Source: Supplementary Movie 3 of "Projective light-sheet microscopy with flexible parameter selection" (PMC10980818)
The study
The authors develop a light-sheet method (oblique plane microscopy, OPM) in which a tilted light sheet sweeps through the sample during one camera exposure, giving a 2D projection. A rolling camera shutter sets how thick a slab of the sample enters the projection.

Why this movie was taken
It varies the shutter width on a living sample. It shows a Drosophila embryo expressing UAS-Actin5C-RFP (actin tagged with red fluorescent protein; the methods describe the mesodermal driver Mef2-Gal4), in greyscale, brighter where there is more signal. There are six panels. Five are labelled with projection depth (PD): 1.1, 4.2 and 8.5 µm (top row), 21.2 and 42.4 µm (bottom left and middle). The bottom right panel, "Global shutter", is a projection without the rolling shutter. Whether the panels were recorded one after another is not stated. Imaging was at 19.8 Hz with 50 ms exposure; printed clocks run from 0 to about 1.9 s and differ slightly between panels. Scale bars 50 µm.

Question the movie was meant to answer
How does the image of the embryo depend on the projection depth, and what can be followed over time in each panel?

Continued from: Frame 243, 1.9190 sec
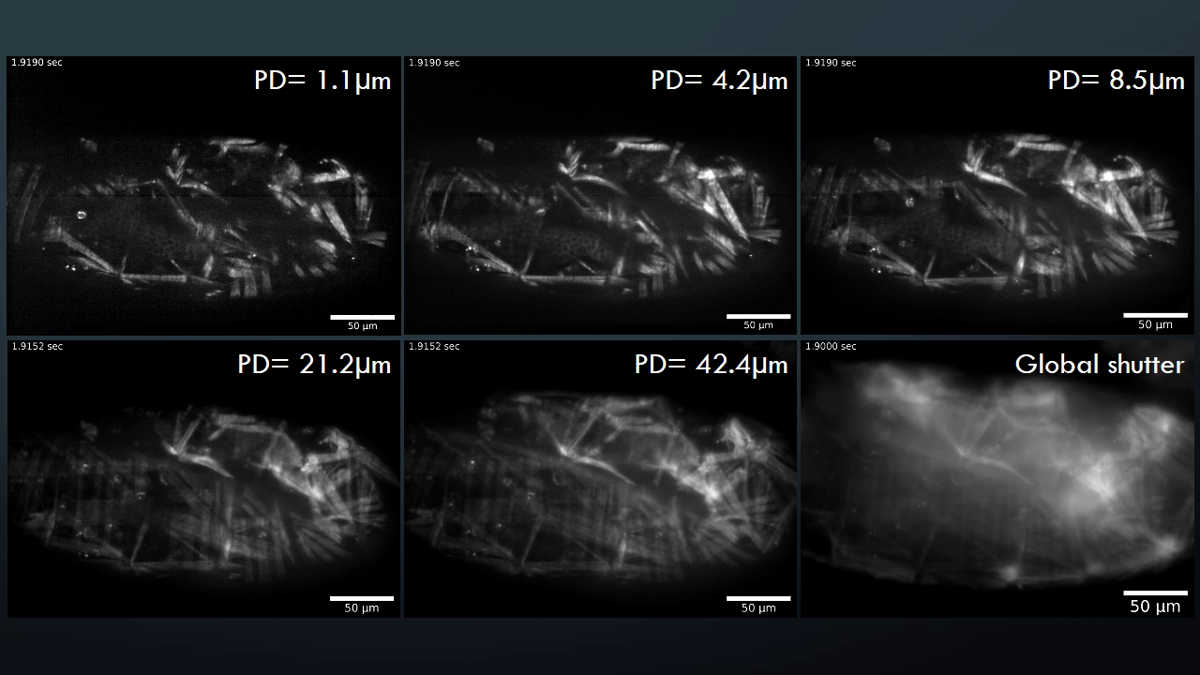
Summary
Mef2-Gal4 drives Actin5C-RFP in the mesoderm, so signal mainly marks muscle actin. Body-wall muscles are known to be fused, multinucleate fibres anchored to tendon cells; motor-neuron input releases calcium, and myosin pulls on actin. Here straps already converge on probable attachment sites, and a dense group lies at the presumed head, suggesting a late embryo.

One pass lasts about 5 s and is then replayed. In the 1.1 µm panel the embryo contracts. After about 0.25 s of rest, the rear wall slides about 20 µm toward the presumed head, whose tip moves about 1 µm or less. The long lower strap shortens from about 63 to 49 µm by 1.5 s. Stretches of wall shorten in order: behind this strap (0.9 s), along it (1.5 s), ahead of it (3.8 s). Each partly relengthens, as in a slow forward wave. The inner mesh mostly stays put, so the wall slides past it. The 4.2 µm panel shows the rear wall moving rearward by up to 11 µm and half returning; the 42.4 µm panel shows a 4–5 µm excursion; the 8.5 and 21.2 µm panels show only small or local shifts. All panels dim by 20–30%, probably through bleaching.

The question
The movie answers the first half clearly. At 0 s, 1.1 µm shows cut fibres and mesh; 4.2 and 8.5 µm keep the mesh and lengthen fibres; 21.2 and 42.4 µm join whole muscle sets but lose the mesh; the global shutter buries most fibres in haze.

The second half is answered partly. At 1.1 µm, attachment points, fibre length and passing bodies can be followed through a contraction, but fibres leaving the slab are lost. At 4.2 µm, wall lengthening and mesh are followed together. At 42.4 µm, whole muscles and moving bodies are followed without depth. The panels started from trunk positions nearly 20 µm apart, so they are separate recordings and do not compare slabs on one movement. Clocks reach about 5 s, beyond the stated 1.9 s.

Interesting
1. The rear-to-front shortening suggests peristalsis. First complete embryonic waves take about 10 s (PMC3631234) and newly hatched larvae about 1.4 s (PMC3616270), so a movement lasting several seconds suits an immature circuit. Shortening is well supported; the wave order rests on one event. A muscle calcium reporter with temperature-sensitive *shibire* in neurons would test whether nerves drive it.

2. Round bodies, one about 8 µm across, behave differently. The ring in the 1.1 µm slab moves with the wall, but a body in the 42.4 µm slab jumps about 16 µm in 0.3 s while rear fibres slip back. They could be hemocytes holding engulfed RFP, or vesicles, moved by displaced fluid or gut. Movement is fairly certain, identity is not. A hemocyte marker with fast volumetric imaging would test this.

3. The inner mesh has regular dark gaps and barely follows the wall. The driver is active in visceral muscle (PMC11730430), so it may be muscle around a loosely suspended gut, with gaps between fibres or at nuclei; another tissue or autofluorescence is possible. Confidence in identity is low. A visceral-muscle marker, a nuclear label and a driver-free control would test it.

